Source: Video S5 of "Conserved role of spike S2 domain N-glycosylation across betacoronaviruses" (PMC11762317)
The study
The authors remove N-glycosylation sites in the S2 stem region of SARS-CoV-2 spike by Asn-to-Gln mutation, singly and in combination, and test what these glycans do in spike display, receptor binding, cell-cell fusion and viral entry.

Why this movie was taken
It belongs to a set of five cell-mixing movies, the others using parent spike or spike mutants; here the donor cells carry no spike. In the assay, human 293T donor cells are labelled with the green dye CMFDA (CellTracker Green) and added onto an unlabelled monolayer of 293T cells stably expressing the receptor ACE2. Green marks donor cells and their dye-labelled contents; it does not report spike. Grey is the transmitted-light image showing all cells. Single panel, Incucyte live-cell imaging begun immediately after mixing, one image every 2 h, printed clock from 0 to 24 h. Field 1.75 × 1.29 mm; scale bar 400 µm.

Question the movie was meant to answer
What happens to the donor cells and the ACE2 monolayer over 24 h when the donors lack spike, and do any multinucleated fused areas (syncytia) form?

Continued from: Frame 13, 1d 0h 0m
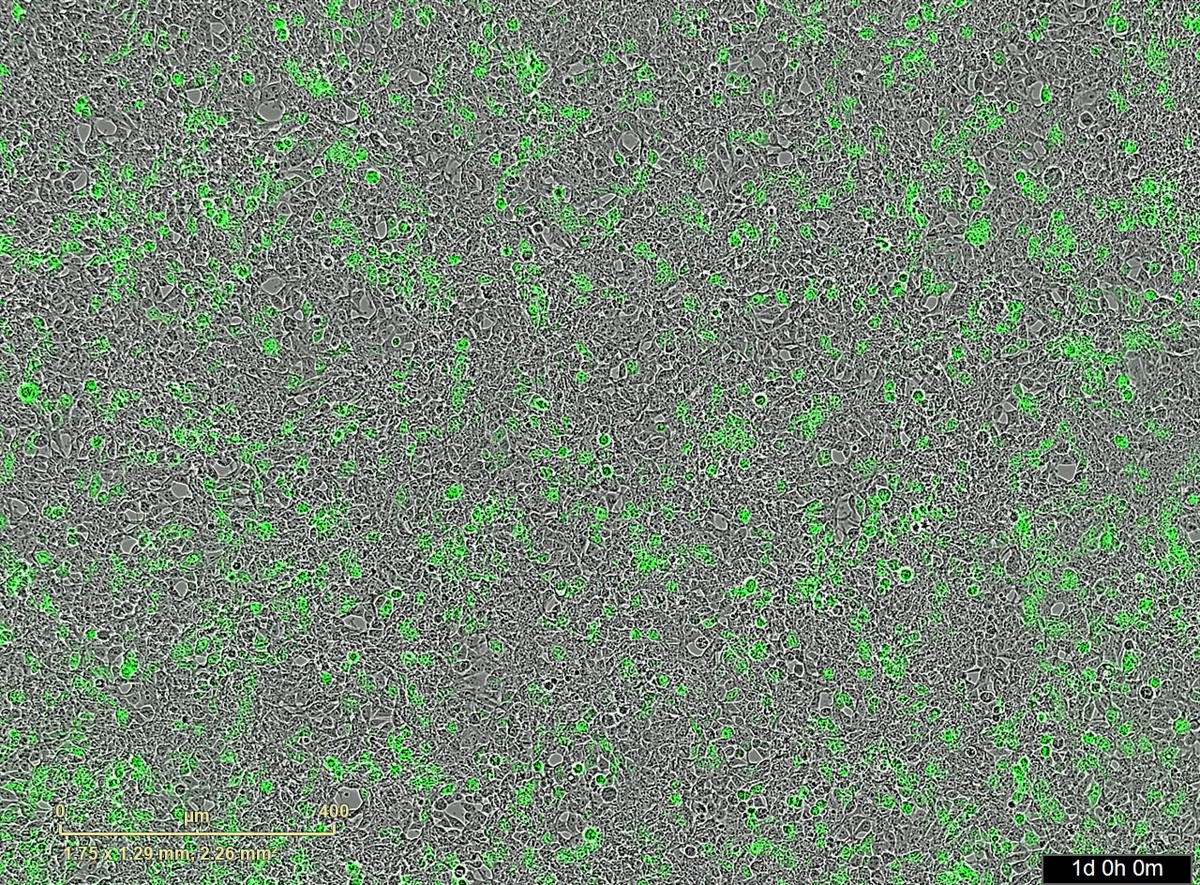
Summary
Spike-free 293T donors join the ACE2 monolayer by attaching, spreading and rearranging, without visibly merging with it. At 0 h the donors are round, about 15–20 µm across, and sit on a flat, gapped sheet. Most of the gap area closes in the first 2 h, and by 4 h roughly two-thirds of the sharply rounded donors have lost that shape. By 8 h many are angular cells wedged among unlabelled neighbours. Integrin adhesion and actin-driven spreading probably do this; neither needs spike. Late donors keep flattening until about 14 h. The labelled area roughly doubles over the day, while labelled cells do not dim in this contrast-adjusted display, so larger donor footprints are visible but dye dilution is not. From 14 to 24 h the crowded layer stays mobile: pockets of bare substrate open, widen and close, probably through crawling and contraction. Large labelled bodies, some present at mixing, flatten, contract, respread or touch other donors without steady growth. At 24 h cell borders still run through most of the layer.

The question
Donors lacking spike attach to and intermingle with the ACE2 cells over 24 h, and no expanding syncytia form. The 0 h and 8 h frames show round donors becoming flat members of the layer; the 14, 16 and 24 h frames show label mostly in cell-sized units or clusters. In the matched parent-spike movie, smooth, borderless areas cover about 10% of the field by 4 h and 18% by 16 h; here none is found after the first hours. That contrast supports spike as the trigger, although the parent monolayer began sparser. The movie answers clearly that large-scale fusion is absent, but only partly whether any multinucleated cells exist: nuclei cannot be counted, borders inside dense donor clusters are not resolved, and a small fusion with an unlabelled cell could pass as a spread donor.

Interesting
First, a few labelled bodies are already oversized at mixing, about 30 µm across, and two spread to 40–50 µm by 4 h. One of these then draws in and flattens again at 16 h. They could be polyploid donors, donors fused before mixing, or clumps. I am confident of their size and early presence, not their nature. Nuclear and membrane markers in the donors would distinguish these.

Second, the layer never seals: pockets keep appearing until 24 h despite crowding. Neighbours may pull apart faster than protrusions cover the substrate; cell death could also leave holes. I am confident of the turnover, less so of the cause. Imaging every few minutes with a death marker, with and without a ROCK inhibitor, would test this.

Third, label becomes more clustered after about 12 h, mainly over 20–45 µm, or one to two cell widths, even when equal labelled areas are compared. The movie with the most heavily mutated spike shows a similar rise. Clusters could be sister cells, donors that settled together, or donors preferring one another over ACE2 cells; wider single cells add to the effect. My confidence is moderate in the clustering, low in its cause. Mixing donors of two colours would help: single-colour clusters suggest sisters, mixed ones settling or sorting, and blocking division would test the first.

